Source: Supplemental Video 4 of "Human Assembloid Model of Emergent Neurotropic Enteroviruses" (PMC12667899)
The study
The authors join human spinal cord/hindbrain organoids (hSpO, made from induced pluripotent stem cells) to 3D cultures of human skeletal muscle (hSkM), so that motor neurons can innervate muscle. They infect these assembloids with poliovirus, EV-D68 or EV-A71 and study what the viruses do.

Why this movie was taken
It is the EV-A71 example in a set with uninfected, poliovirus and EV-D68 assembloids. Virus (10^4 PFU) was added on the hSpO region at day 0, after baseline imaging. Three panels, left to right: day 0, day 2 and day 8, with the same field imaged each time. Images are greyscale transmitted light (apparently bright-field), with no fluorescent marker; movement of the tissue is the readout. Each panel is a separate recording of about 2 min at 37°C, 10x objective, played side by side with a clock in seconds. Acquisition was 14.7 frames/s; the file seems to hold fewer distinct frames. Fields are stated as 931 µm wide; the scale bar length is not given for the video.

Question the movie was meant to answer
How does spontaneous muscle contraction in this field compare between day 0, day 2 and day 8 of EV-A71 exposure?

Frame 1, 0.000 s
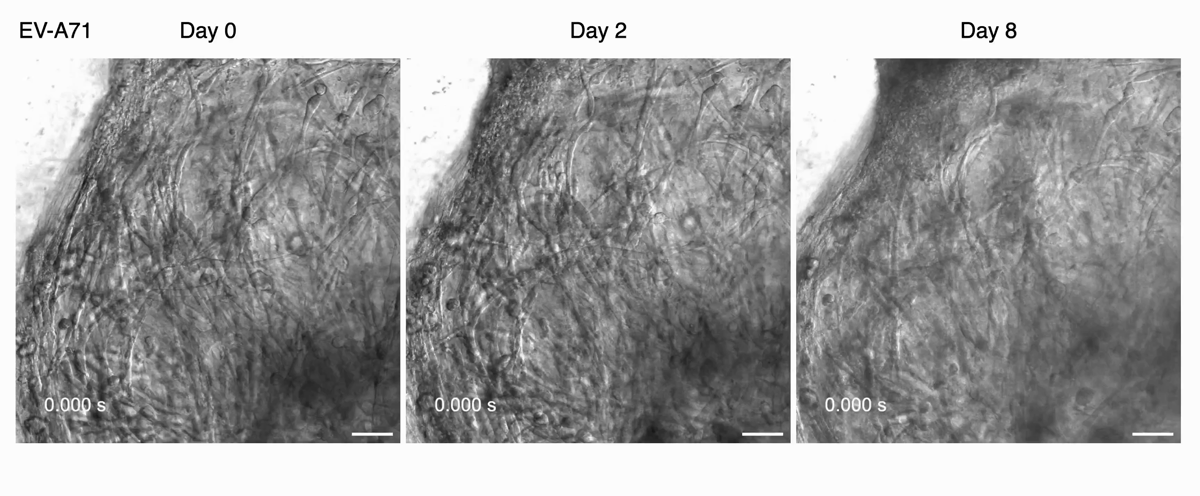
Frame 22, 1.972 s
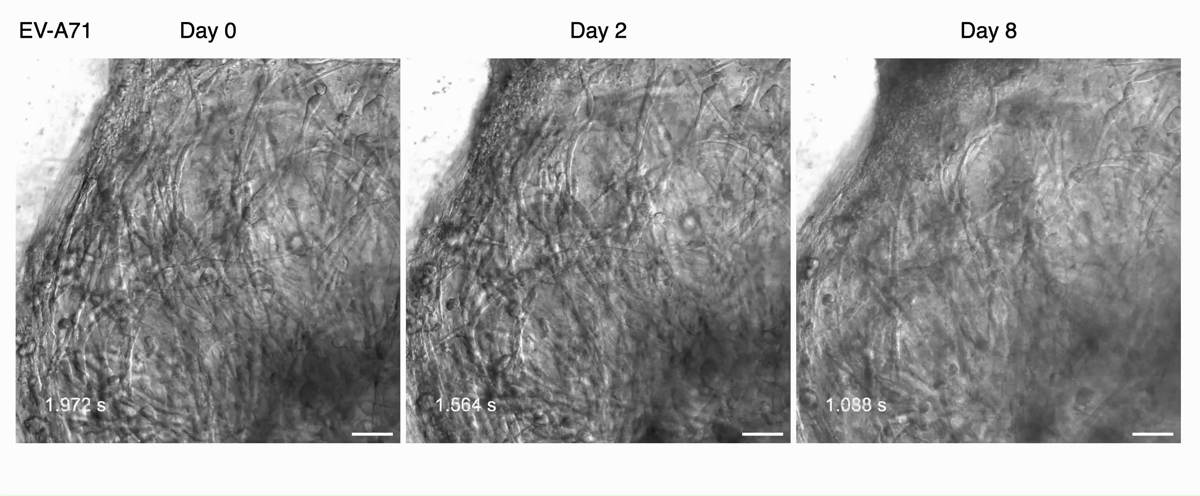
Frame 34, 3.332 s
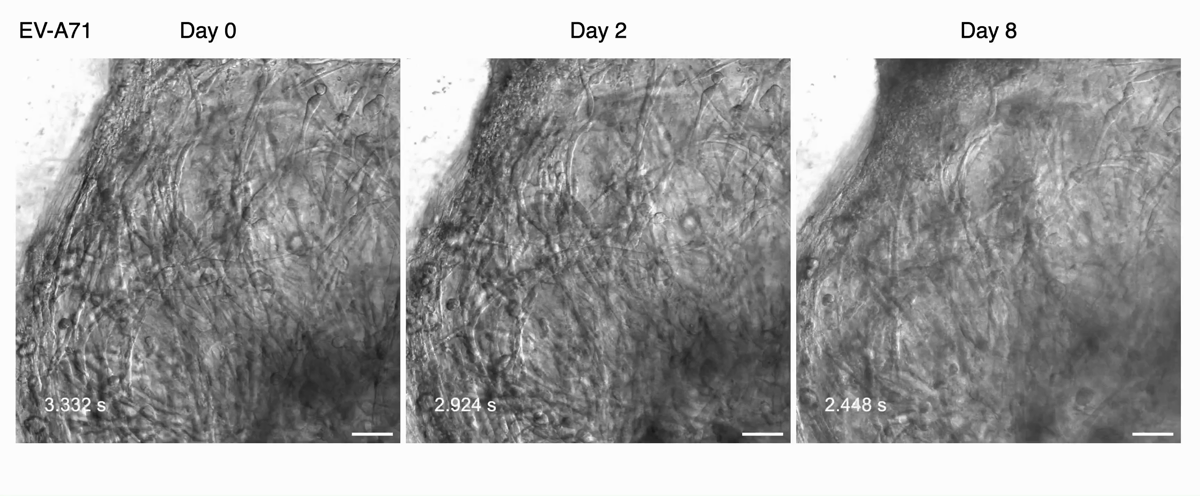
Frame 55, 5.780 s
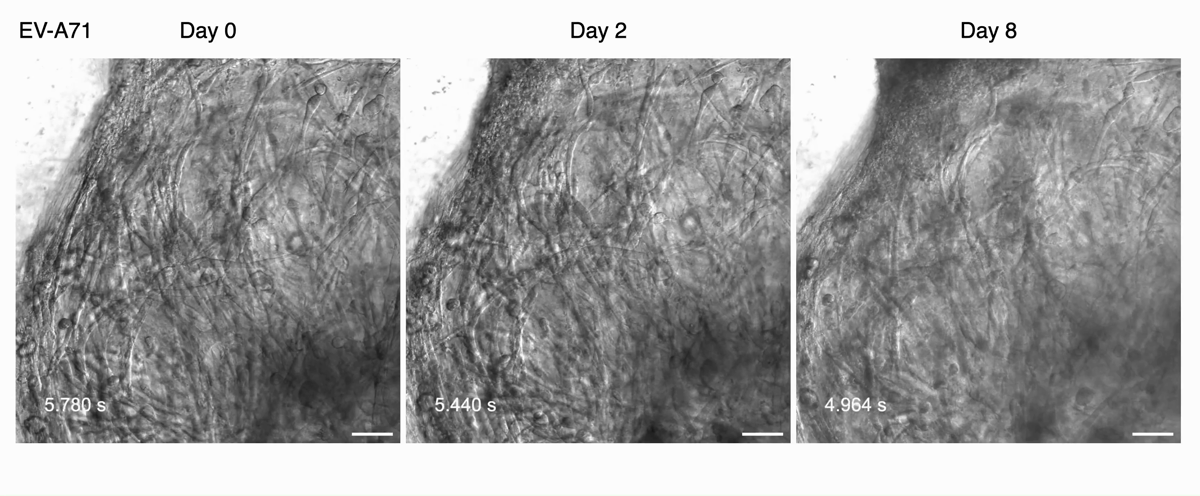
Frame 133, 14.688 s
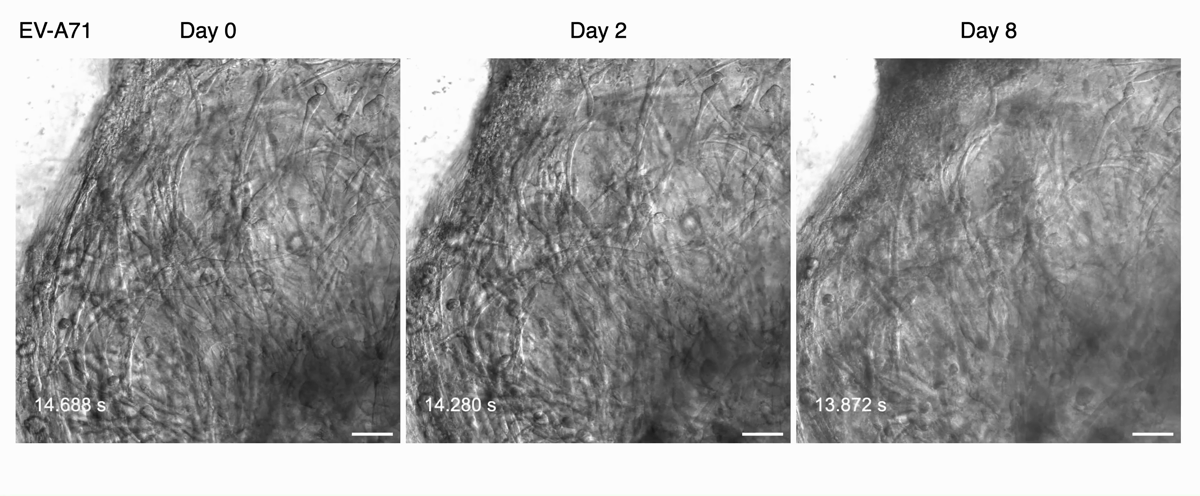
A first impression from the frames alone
The same fibre group contracts more often and more strongly two days after EV-A71 than before virus. Seen: the tracked notes count 13 contractions of the oblique fibres at day 0, drawing tissue in by about 2 µm. At day 2 there are about 34 peaks after an initial relaxation, the largest about 3.5 µm. Full recoil continues to the last bout. Known: acute motor neuron infection or inflammation can raise excitability before neurons fail. Inference: day 2 may be a hyperexcitable stage that precedes silence, caused by infected motor neurons firing more, loss of inhibitory drive, or inflammatory signals. Ordinary variation between sessions, maturation, or recovery from handling could also explain it, since this is one field and one 2 min recording per day.

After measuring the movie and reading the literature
Day-2 twitch surge is probably ordinary variability
In one field, one bundle of muscle fibres twitches more than twice as often, and sometimes harder, two days after EV-A71 than before, but muscle without virus changes by as much between the same days (mostly downward) and the paper's average over 14 infected fields shows no rise.

What is missing comes first: no movie records neurons, there is one EV-A71 field, and replicate recordings were not available. Cause is therefore untested.

What is seen is real. Registering the two days and following the tissue by calibrated optical flow finds the same bundle pulling toward the same point. It made about 13 contractions in two minutes before virus and about 31 two days later. The largest grew from 1.6 to 2.7 µm, and by day 8 nothing moved. Counting small movements too narrows the gap to 23 against 34.

The detail weakens the proposed meaning. Before virus the bundle was active mainly between 25 and 68 s and made 10 contractions in its busiest half minute, the same as on day 2. The excess is mainly time spent active. Seventeen of 31 later contractions are of the old size. Fourteen are nearly doubled, with the same spatial pattern, and these are the best evidence for a real change of state. Elsewhere in the field, of four matched spots two rose and two fell.

The needed control is muscle without virus. After matching the uninfected field between days (21 of 36 patches agree), two of five spots changed more than fivefold in rate and one strengthened from 1.36 to 2.46 µm, as much as the EV-A71 bundle. The rate changes were falls and none rose, and spots chosen for being active at the start are expected to fall, so this shows size of variation, not its direction. Switching by 2.2-fold or more within a recording was seen in 3 of 24 uninfected spots, so it occurs but is not the rule. Matched fibres after EV-D68 kept their rate; after poliovirus two of three slowed. One hint points the other way: the moving fraction of the field rose in all three infected movies and little in the uninfected one.

The paper's figure is the decisive available test. Its mean over 14 EV-A71 fields is about 30 events at day 0 and 28 at day 2, and its day-0 traces burst and fall quiet before any virus. Cytokines after EV-A71 rise mainly from day 4, so inflammation at day 2 has little support. Early irritability is a known idea, from myoclonic jerks in children. I found no report of an early rise of contraction in human neuromuscular tissue, and this movie does not establish one. The likeliest reading is ordinary variability of one bundle.

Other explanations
1. Virus-induced hyperexcitability before silence: about 10%. Untested by any recording of neurons. For: the large contraction class; field-wide rise in 3 of 3 infected movies; motor neurons and astroglia carry EV-A71 RNA at 2 dpi. Against: flat 14-field mean; 2 of 4 spots in this field fell; only about 3% of labelled neurons were EV-A71-positive. The inflammatory version is weaker still: in Supplementary Fig. 1 most EV-A71 cytokines are near or below control at day 2 and rise at day 4 and later.

2. Maturation or handling, without virus: about 15%. For: assembloids were only about 2 weeks old; 1 uninfected spot strengthened by the same amount. Against: uninfected group mean about 36 to 33; 4 of 5 uninfected spots weakened or stayed.

3. Focus, drift or encoding artefact: about 3%. Against: same tissue registered, flow calibrated, quiet region 0-1 events on both days, motion converges locally. Held or near-static frames at the ends affect only the apparent initial relaxation.

4. Separate motor units merging into one: about 2%. For: first-component share 0.37 to 0.72. Against: neighbours are dragged passively (r 0.98), and the active half of day 0 is already 0.50.

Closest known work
Nearest opened: PMC12667899 (source). Same assay, virus and day 2; its mean shows no rise and its fields vary widely. Left over: rate and amplitude of one identified bundle across days, which is a measurement rather than a new finding.
PMC6688366 (opened): myoclonic jerks are an early sign of EV-A71 brain disease in children. Same idea of an irritable stage, but in patients.
PMC5422919, PMC9304572 (abstract openings only): Theiler's virus, a picornavirus, with acute seizures and altered inhibition in mouse brain; other virus and tissue.
PMC10470749 (opened by keyword): EV-D68 in human spinal cord organoids; no contraction or electrophysiology passage found.
PMC8540961 (opened by keyword): herpes viruses reduced activity of human cortical neurons; opposite direction.
PMC11437828 (opened by keyword): West Nile and Usutu virus in human motor neurons; no firing result found.
Ten searches (titles and abstracts only) found no report of an early contraction increase after EV-A71 in human neuromuscular tissue.

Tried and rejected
My first attempts to match the uninfected field across days failed (correlation 0.27; 0.33 with rotation only). Rotation plus scaling gave 21 of 36 consistent patches, so my earlier statement that it could not be matched was wrong. I had also said that uninfected fibres switch in the same way within a recording; the count is only 3 of 24 spots, so this is narrowed. I had listed cytokine release as support for hyperexcitability at day 2; Supplementary Fig. 1 does not support that. Synchronisation (effective dimensions 5.9 to 1.9) was dropped because neighbours are dragged passively. Recruitment of a different fibre was dropped: same map, r 0.98; size only weakly tied to duration, r 0.36. Drift and focus do not explain the motion.

